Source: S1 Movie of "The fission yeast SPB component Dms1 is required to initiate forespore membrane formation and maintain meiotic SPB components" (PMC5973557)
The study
The authors study sporulation in the fission yeast Schizosaccharomyces pombe, in which meiosis is accompanied by the making of a new membrane inside the cell, the forespore membrane, a precursor of the spore plasma membrane. They test what the protein Dms1 does in this process by comparing wild-type cells with cells lacking the dms1 gene.

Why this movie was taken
It is the wild-type reference for a matching movie of the deletion mutant. Wild-type cells (strain KI44) were kept on sporulation medium at 28°C for 16 h, and after conjugation were moved to a glass-bottom dish and filmed live by fluorescence microscopy. GFP-Psy1 (green) is the forespore membrane marker; mCherry-Atb2 (magenta) is labelled alpha-tubulin and shows microtubules, including the spindle. Single merged panel; 48 frames, printed clock from 0 to 94 min, so about 2 min per frame. There is no scale bar in the frames shown.

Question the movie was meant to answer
In a wild-type cell going through meiosis, where and when does the GFP-Psy1 signal change, and how does this relate to the microtubules?

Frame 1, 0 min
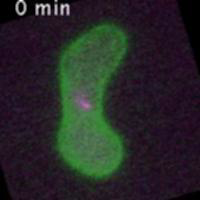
The cell is a zygote: two starved fission yeast cells have fused, and the two-lobed outline with a narrow waist still records the mating. Its diploid nucleus should pass through two meiotic divisions to give four haploid nuclei, each packaged into a spore. From other work, the spindle pole bodies have two jobs. They nucleate spindle microtubules inside the nucleus, and in meiosis II their modified cytoplasmic face becomes the platform where vesicles fuse into a forespore membrane. That membrane then spreads around the adjacent nucleus and closes. Psy1 is a syntaxin-like SNARE protein of the plasma membrane that is known to relocate to the forespore membrane, so GFP-Psy1 can report both its old and new homes. This wild-type cell sets the normal timing and place against which loss of Dms1 will be judged.

At 0 min no forespore membrane has begun. GFP-Psy1 lines the zygote's periphery, with a diffuse haze inside and no internal arcs or spots. mCherry-Atb2 is concentrated in one short bar at the waist, with no long cytoplasmic arrays visible, so tubulin has been gathered into a single compact spindle. This is probably early meiosis I, before the spindle elongates, although chromosomes are not labelled to confirm it.

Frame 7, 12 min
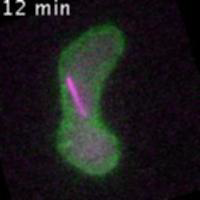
The meiosis I spindle has assembled and then paused at a nearly constant length. The mCherry-Atb2 bar nearly doubles in length by 4 min and stays near that length until 10 min. By 12 min it is about 15% longer and looks sharper, lying obliquely along the zygote's long axis. That gain is too small to show that anaphase B, the sliding apart of the poles, has begun, since a slight change of tilt would look the same.

In other fission yeast work, meiotic spindles pass through assembly, a constant-length phase and elongation, and zygotes spend most of each division in the constant-length phase (PMC7295595). That phase covers metaphase and anaphase A, while kinetochores attach and the spindle checkpoint delays separation. Sliding of antiparallel midzone microtubules by kinesins then drives elongation. The pause supports the earlier reading of early meiosis I, though chromosomes are unlabelled. A faint tubulin haze beside the spindle is probably nucleoplasm, as expected for closed division inside an intact nuclear envelope.

GFP-Psy1 remains mainly at the plasma membrane, with no cap at either spindle end. Having spindle poles is therefore not enough to start the forespore membrane, consistent with the poles not yet being modified as they are in meiosis II.

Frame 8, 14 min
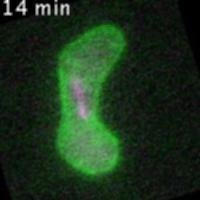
The spindle has probably tilted or drifted partly out of focus rather than come apart. mCherry-Atb2 is now faint and blurred toward one pole but still bar-like at the other, and it spans about the same distance along the same oblique axis. True disassembly would be surprising here, because in other work the meiosis I spindle first elongates far enough to carry its two nuclei well apart. There is no clear further lengthening, so nothing yet shows anaphase B; a tilted spindle would also look shorter than it is.

GFP-Psy1 still follows the plasma membrane, with no cap or arc at either spindle end, so forespore membrane assembly has not visibly begun. Its apparent rise is not evidence of new Psy1, since the empty background brightened in the same channel. The zone around the spindle has less GFP-Psy1 than the surrounding cytoplasm, which fits a nucleus still enclosed by its envelope.

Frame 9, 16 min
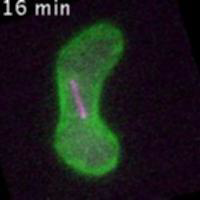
The meiosis I spindle is still intact and holding its length, so the faint, blurred tubulin at 14 min was a passing loss of focus or a tilt, not disassembly. mCherry-Atb2 is again one sharp, straight, continuous bar along the same oblique axis in the waist, with no gap between its poles. A spindle rebuilt from scratch within 2 min would be unlikely to reappear with the same position and orientation.

The poles are no farther apart than at 12 or 14 min, so the small gain at 12 min was not the start of sustained elongation. The spindle may still be in metaphase or anaphase A, perhaps while homologous chromosomes finish attaching, but unlabelled chromosomes leave this open. Tubulin is brighter toward one pole, probably because that end lies nearer the focal plane.

GFP-Psy1 remains at the plasma membrane and in the diffuse cytoplasmic pool. The paler spindle tip nearer the lower lobe is too slight to count as a forespore membrane cap.

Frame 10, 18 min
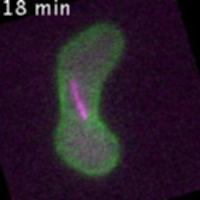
The meiosis I spindle is still holding its length, so the cell has not visibly committed to pulling its poles apart. The mCherry-Atb2 bar keeps its position and oblique axis in the waist, and its length is unchanged within the blur at its ends, whereas sustained anaphase B sliding would be expected to separate the poles clearly within a few minutes. A steady length does not mean a static spindle: in other fission yeast work, outward and inward motor forces balance during this phase (PMC7295595), and the microtubules probably keep turning over.

Tubulin looks stronger, but its empty background rises too, so this is not evidence of recruitment. GFP-Psy1 is dimmer throughout the cell with no change in where it lies, which a focus change or display scaling would explain better than a sudden loss of Psy1. GFP-Psy1 still outlines the plasma membrane. The pale spindle tip seen at 16 min has not grown into a cap, which supports the view that forespore membrane assembly has not started at either pole.

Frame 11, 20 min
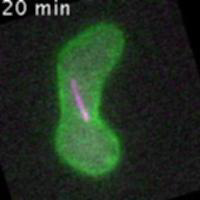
The meiosis I spindle is still close to its plateau length, with a hint of slow elongation. The mCherry-Atb2 bar is about 8% longer than at 18 min, partly because the pole nearer the lower lobe sits slightly deeper; the other pole has barely moved. This could be the first outward sliding of anaphase B, but a slight change of tilt would look the same and gains of this size have reversed before, so poles that keep separating are needed to settle it. The bar remains straight and unbroken, as expected if its antiparallel microtubules are still bundled at the midzone.

The lower spindle tip is pale again, but it coincides with the strongest tubulin signal and a cell-wide rise in GFP-Psy1 brightness that the background partly shares. Overlap is therefore likelier than Psy1 recruitment to that pole. No arc extends from either tip, and GFP-Psy1 still marks the plasma membrane, so forespore membrane assembly has not visibly begun.

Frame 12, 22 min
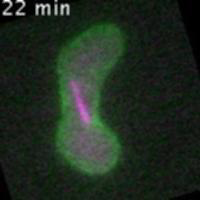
The meiosis I spindle now appears to be creeping longer, so slow pole separation may have begun. The mCherry-Atb2 bar keeps its oblique axis in the waist, and its ends are roughly a tenth farther apart than at 20 min and about a fifth farther than at 18 min. The bar also looks broader and softer, probably from a focus change rather than added microtubules, so the size of the gain is uncertain and anaphase B is still not proven. If sliding has started, it is slow, as though outward force only slightly exceeds the forces restraining the poles.

The lower spindle tip has lost the pale signal seen at 20 min, even though its tubulin remains strong. A growing forespore membrane should persist and spread, so this supports overlap or brightness flicker over Psy1 recruitment. The small GFP-Psy1 bright patch beside that pole follows the cell edge at the waist and was present at 20 min, so it is probably plasma membrane. Neither pole has a visible cap, and Psy1 has not visibly relocated.

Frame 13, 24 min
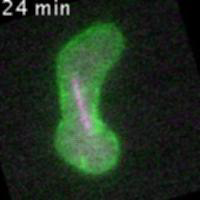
The meiosis I spindle is probably now in early anaphase B, with antiparallel microtubules sliding outward and driving its poles apart. The mCherry-Atb2 bar has lengthened by roughly a fifth since 22 min, continuing the slow gains since 18 min. Most of the separation comes from the lower pole, while the upper one has moved little, and the bar has turned slightly toward the zygote's long axis. The narrow waist may help align the spindle. The small gain at 12 min that did not last is a reason for caution: a tilt into the focal plane could add length, so separation must continue.

GFP-Psy1 looks brighter and sharper at the plasma membrane, which a focus change could explain. A new short bright streak projects inward from the lower lobe's edge, perhaps a membrane fold or a vesicle cluster. It lies far from the lower spindle pole, so it is not a forespore membrane cap, and neither pole has one.

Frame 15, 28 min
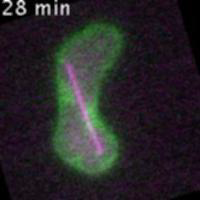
The zygote is now clearly in anaphase B of meiosis I, which settles the doubt left at 24 min, and the pole separation has accelerated. The mCherry-Atb2 spindle lengthens by only about an eighth by 26 min, then by half again by 28 min, ending about two-thirds longer than at 24 min. Both poles advance, the lower one farther overall, so the spindle crosses the waist with one end in each lobe. A tilt is unlikely to mimic sustained lengthening this large.

The bar stays continuous, so sliding is probably accompanied by microtubule growth at the midzone; sliding alone would use up the overlap. This should carry the two sets of homologous chromosomes apart, though they are unlabelled.

GFP-Psy1 still marks the cell periphery, and neither pole has a cap. The pale spindle segment lies beside bright waist signal, probably overlap. The inward streak has faded, so it was no forespore membrane precursor that persisted. Pole separation in meiosis I alone has not triggered visible Psy1 relocation.

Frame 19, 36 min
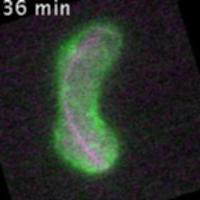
Anaphase B in meiosis I is carrying the spindle poles, and presumably the homologous chromosome sets, deep into opposite lobes. The mCherry-Atb2 spindle is straight and about a fifth longer by 30 min, when its lower pole nears the lobe's end. It then bends, becoming a bow roughly 55–60% longer than at 28 min by 34 min, and its upper end has crept a little farther into its lobe by 36 min. The upper pole turns into its lobe while the midzone bows toward the convex side of the bent zygote. This suggests that continued sliding and microtubule growth push the spindle against the cell's confines.

At 36 min the spindle is thin but still continuous through the waist, so its midzone has not broken. Microtubules there must still overlap enough to hold the two half-spindles together.

GFP-Psy1 still follows the plasma membrane. Its brightening is partly shared by the background, and the pale signal near the lower pole adjoins the cell edge, so neither shows a forespore membrane cap. Even late anaphase I has not visibly relocated Psy1.

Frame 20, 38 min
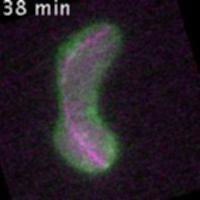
The meiosis I spindle now spans almost the whole zygote and is near the end of its elongation. mCherry-Atb2 can still be traced from pole to pole along the convex side of the cell, strongest in the lower lobe and dimmest at the waist, where the bundle hugs the cell edge. Its upper end has advanced again and reaches the tip of its lobe, while the lower pole, already at its own end, has hardly moved. With both poles against opposite cell ends, further sliding would have little room except to bend the spindle more. The dim waist marks the midzone as the likely weak point, but it has not yet visibly parted.

The two sets of homologous chromosomes, if they follow the poles, remain at opposite ends of the zygote.

GFP-Psy1 dims throughout, and the background shares that drop, so this is not loss of Psy1. The pale spot beyond the lower pole persists but still touches the cell edge and has not spread into an arc, so no forespore membrane is established.

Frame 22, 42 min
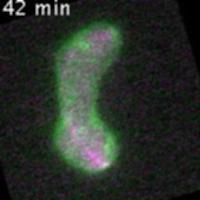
The meiosis I spindle has now come apart, ending the first division and leaving tubulin near each pole. The mCherry-Atb2 track in the upper lobe becomes a diffuse patch by 40 min, while the lower arm still reaches the waist. By 42 min that arm too has shrunk to a short, thick patch by its pole, with a faint remnant behind it. This supports midzone failure, with microtubules shortening back toward the poles. Defocus is unlikely, since no continuous bundle returns as the lower patch stays bright.

The two patches probably mark the daughter nuclei, where freed tubulin could soon be reused for two meiosis II spindles. The lower one may already hold nascent spindle microtubules, but none is resolved.

The pale spot beyond the lower pole is sharper and carries both markers. It still abuts the plasma membrane and the GFP background has risen, so a forespore membrane precursor is possible but unproven. The new GFP-Psy1 streak in the upper lobe appears only at 42 min and is equally uncertain.

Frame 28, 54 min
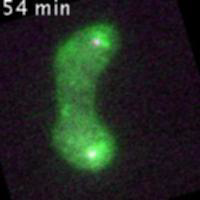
The zygote has probably entered meiosis II, rebuilding one compact spindle in each lobe as GFP-Psy1 begins moving to the nuclear regions. The diffuse mCherry-Atb2 patches fade after 44 min, and by 48–50 min a small focus stands out in each lobe and persists. The lower focus also moves inward from the cell end between 44 and 50 min, as if the pole were released once the long spindle had gone. Tubulin freed by the first spindle has probably been gathered between newly separating spindle poles, although these are not resolved.

From 46 min, GFP-Psy1 forms a crescent beside the lower focus; a fainter streak lies beside the upper one by 48–50 min. By 54 min both foci have bright, irregular patches next to them, while the outline at the plasma membrane has lost its crispness. Recurrence in both lobes supports early forespore membrane assembly by vesicle fusion at modified poles; in other work, Psy1-marked precursors appear as puncta that merge into arcs near the nuclei before anaphase II (PMC7712896). Focus or display scaling may exaggerate the loss at the edge. No separate caps or closed membranes are resolved.

The pale lower spot, previously against the cell edge, now lies clearly inside, so it was probably associated with the pole rather than plasma membrane alone.

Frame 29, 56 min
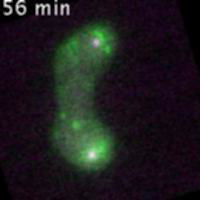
The zygote is probably still early in meiosis II, with GFP-Psy1 membrane gathering close to both compact tubulin foci. The mCherry-Atb2 foci have not moved or lengthened, so neither spindle shows anaphase II elongation, although a spindle seen end-on would also look like a dot.

In the upper lobe, GFP-Psy1 now forms a broken arc on the side of the focus facing the cell tip, with two brighter parts. These could be young forespore membranes at two spindle poles, or one cluster of vesicles and membrane; the poles are too close to separate. The lower focus keeps its one-sided GFP-Psy1 patch. That these signals persist near both foci strengthens the case for forespore membrane assembly.

Two small GFP-Psy1 spots stand out near the waist, perhaps vesicles or endosomes carrying Psy1 from the plasma membrane, though no transport is seen. The fainter cytoplasm is not proof of depletion, because the background also drops.

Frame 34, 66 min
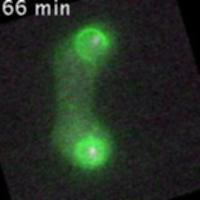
The zygote is now expanding forespore membranes in both lobes during meiosis II, and GFP-Psy1 has concentrated there. In the upper lobe, the broken arc becomes a continuous cap by 58–60 min, then a crisp dome, and by 64 min curves most of the way around the tubulin focus, with a gap still on one side. The two bright parts at 56 min were therefore probably parts of one outline. In the lower lobe, the one-sided patch becomes a halo, then a ring around its focus. Most of the widening, about a third to a half, happens between 58 and 64 min.

Vesicle fusion probably supplies this growth. The plasma membrane outline is no longer distinct, consistent with Psy1 leaving it, though new Psy1 may contribute.

mCherry-Atb2 stays as one compact focus per lobe, so neither spindle shows anaphase II elongation. The spindles may still be short, or may be seen partly end-on. Either would keep the two poles too close to separate here and could hide a second membrane in each lobe; four membranes would be expected. A ring in one focal plane does not prove closure.

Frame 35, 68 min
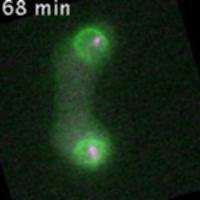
The forespore membranes persist around both tubulin foci with little clear expansion, so this interval adds more about the spindles than about membrane growth. The lower mCherry-Atb2 focus is now a short, oblique bar inside its GFP-Psy1 ring. This shows a spindle with length in the focal plane, either short or tilted, rather than a mere dot of tubulin. A faint extension was already present at 66 min and tubulin contrast has improved, so the bar does not establish anaphase II elongation.

In the upper lobe, GFP-Psy1 keeps about the same ring diameter. The side that had a gap now carries a weak, blurred signal, perhaps because the membrane is extending there, but closure remains unproven. The upper tubulin focus still lies off-centre, nearer the lobe tip; a tilted spindle, or one still confined to one side of its nucleus, could explain the offset.

GFP-Psy1 dims in both rings and the cytoplasm together, which probably reflects focus or display scaling rather than membrane loss. Four separate membranes are still not resolved.

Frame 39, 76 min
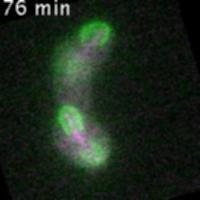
The zygote is now in anaphase B of meiosis II, and each lobe's forespore membrane signal is separating into two. From 68 to 72 min the mCherry-Atb2 bars lengthen step by step inside GFP-Psy1 outlines that stay nearly round, and the upper one moves to the centre of its ring. By 74 min both spindles are suddenly nearly twice as long: the lower one lies inside a long, slightly waisted membrane outline, and the upper outline is stretching too. At 76 min an elongated cup opens toward a tubulin-rich gap in the lower lobe, with a blurred partner near the lobe tip. The upper lobe has a cap at its tip, open toward a faint spindle, and hazy GFP-Psy1 toward the waist.

This makes four membranes likely. The earlier rings were therefore probably paired membranes whose rims abutted or overlapped around a short spindle, perhaps partly end-on, and their complete outlines were not closure. The poles probably carry their attached cups apart as the spindle elongates. The open rims let the midzone, and presumably the dividing nucleus, pass between partners; in other work, the openings contract only once anaphase II is under way (PMC7712896).

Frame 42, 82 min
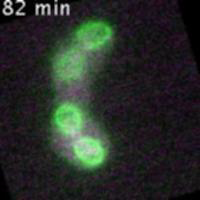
The zygote is finishing meiosis II and wrapping its four presumptive haploid nuclei separately, which confirms the four membranes inferred at 76 min. By 78 min, GFP-Psy1 marks two compartments per lobe; the waist-side one in the upper lobe stays blurred, probably out of focus. After 78 min the four compartments keep about the same spacing and size.

In the lower lobe, the elongated spindle bundle is gone by 78 min and its tubulin-rich midzone is left as a compact remnant between the two compartments. The remnant stretches toward the tip-side membrane as a short bridge at 80 min and is weaker, though not clearly gone, at 82 min. The meiosis II spindle is therefore breaking down from its length inward. Over the same minutes, the elongated cup rounds up and its partner's weak side, facing the midzone, fills in until both outlines look nearly complete. Losing the midzone would clear the opening for the membrane rims to draw together. In other work, a ring of leading-edge proteins, including Meu14, helps guide this step.

Unlike the earlier rings, these surround separate compartments, making closure more plausible, but a single focal plane cannot prove sealing. Pale signal inside the lower compartments may be tubulin enclosed with the nuclei.

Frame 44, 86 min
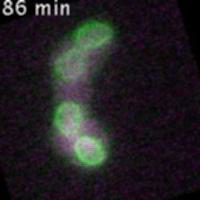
The zygote is probably clearing the last midzone of its lower meiosis II spindle, a late obstacle to sealing the forespore membranes. At 84 min a compact mCherry-Atb2 spot still sits between the two lower compartments, and the waist-side membrane tapers toward it. By 86 min the spot has given way to a diffuse signal.

Tubulin now appears as a haze between the compartments, across the waist and within the membrane outlines, as expected if microtubules have depolymerized into subunits, some enclosed with the nuclei. Its spread through the cytoplasm also fits other work, in which the nuclear barrier becomes leaky for a time at the onset of anaphase II although the envelope stays intact (PMC7712896). The haze's overall strength is uncertain because the channel balance shifts.

The four GFP-Psy1 compartments keep their positions and sizes, so membrane expansion has largely stopped. The lower tip-side ring looks continuous, but its partner is blurred on the side facing the former midzone, so closure there remains unproven. GFP-Psy1 dims cell-wide, which is not evidence of membrane loss.

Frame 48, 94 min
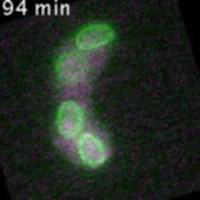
The zygote has probably finished building its forespore membranes and now holds four prespores, two per lobe. In the lower lobe, GFP-Psy1 becomes traceable around the waist-side compartment, including the side facing the former midzone that was blurred at 86 min. This strengthens the case for closure, though one focal plane still cannot prove sealing. The waist-side membrane in the upper lobe sharpens at 90 min and blurs again, so its haze reflects focus, not a defect. The two lower compartments and the upper tip-side one stay within about 10% of their size, so their membranes are no longer expanding.

No mCherry-Atb2 spindle reforms. Tubulin remains diffuse inside the compartments and in the surrounding cytoplasm, which will be left outside the spores, while the zygote's plasma membrane stays without a distinct GFP-Psy1 outline.

In this wild-type cell, Psy1 thus relocates beside compact meiosis II tubulin foci, its membranes separate as the spindles elongate, and they round up as the midzones disappear. Spore wall assembly should follow, but is not shown.

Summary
The zygote builds new membranes inside itself to package four meiotic nuclei, and times this to its second division. In meiosis I, one mCherry-Atb2 spindle held a near-constant length from about 4 to 18 min and lengthened slowly to 26 min. It then elongated fast, bowed against the cell's confines, spanned almost the whole zygote at 38 min and came apart by 42 min. GFP-Psy1 stayed mainly at the plasma membrane throughout, with no established cap at either pole.

By 48–50 min a compact tubulin focus stood in each lobe. From 46–54 min GFP-Psy1 gathered beside these foci, probably by vesicle fusion at modified spindle poles, and by 66 min it surrounded them as ring-like outlines while the plasma membrane outline was lost. The meiosis II spindles lengthened slightly from 68 min and abruptly at 74–76 min, when each outline separated into two. As the midzones vanished (78–86 min), the membranes rounded up. By 94 min four compartments, probably prespores, held diffuse tubulin, with more in the cytoplasm outside.

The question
GFP-Psy1 leaves its plasma membrane pattern only after the meiosis I spindle is gone. It appears beside the meiosis II tubulin foci at about 46–54 min, expands around them by 66 min, splits into paired membranes as the spindles elongate at 74–76 min, and forms four rounded outlines by 94 min. The movie clearly answers where and when the signal changes (compare 38, 66 and 94 min). It answers the link to microtubules only partly: order and position match, but spindle poles and DNA are unlabelled, one focal plane cannot prove closure, and correlation does not show that microtubules guide the membrane. In the companion movie of a dms1-deleted cell, two meiosis II spindles form and elongate without clear GFP-Psy1 outlines, so the spindles alone do not seem to be enough. This wild-type movie by itself does not show what Dms1 does.

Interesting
1. The lower lobe gained GFP-Psy1 first (46 min, against about 48–54 min above), and a pale spot near its pole was traceable from 36 min. One pole may mature earlier. Confidence is low, since focus could explain it. Test: 3D imaging of many zygotes with a spindle pole marker and Spo15, a pole component needed for forespore membrane formation.

2. Both meiosis II spindles stayed compact for about 20 min, lengthened a little from 68 min, then nearly doubled between 72 and 74 min. The two foci in the deletion-mutant movie are also compact and round before elongating, so these spindles may really be short until anaphase B, rather than all happening to point along the viewing axis. Confidence is moderate; tilt cannot be excluded. Test: rapid z-stacks with labelled poles.

3. The plasma membrane outline faded as forespore membranes grew. Existing Psy1 could be internalized and reused, or degraded while new Psy1 is made. Confidence is moderate that the edge is depleted, low on the mechanism. Test: photoconvert plasma membrane Psy1 before meiosis II and follow it, with and without blocked endocytosis.

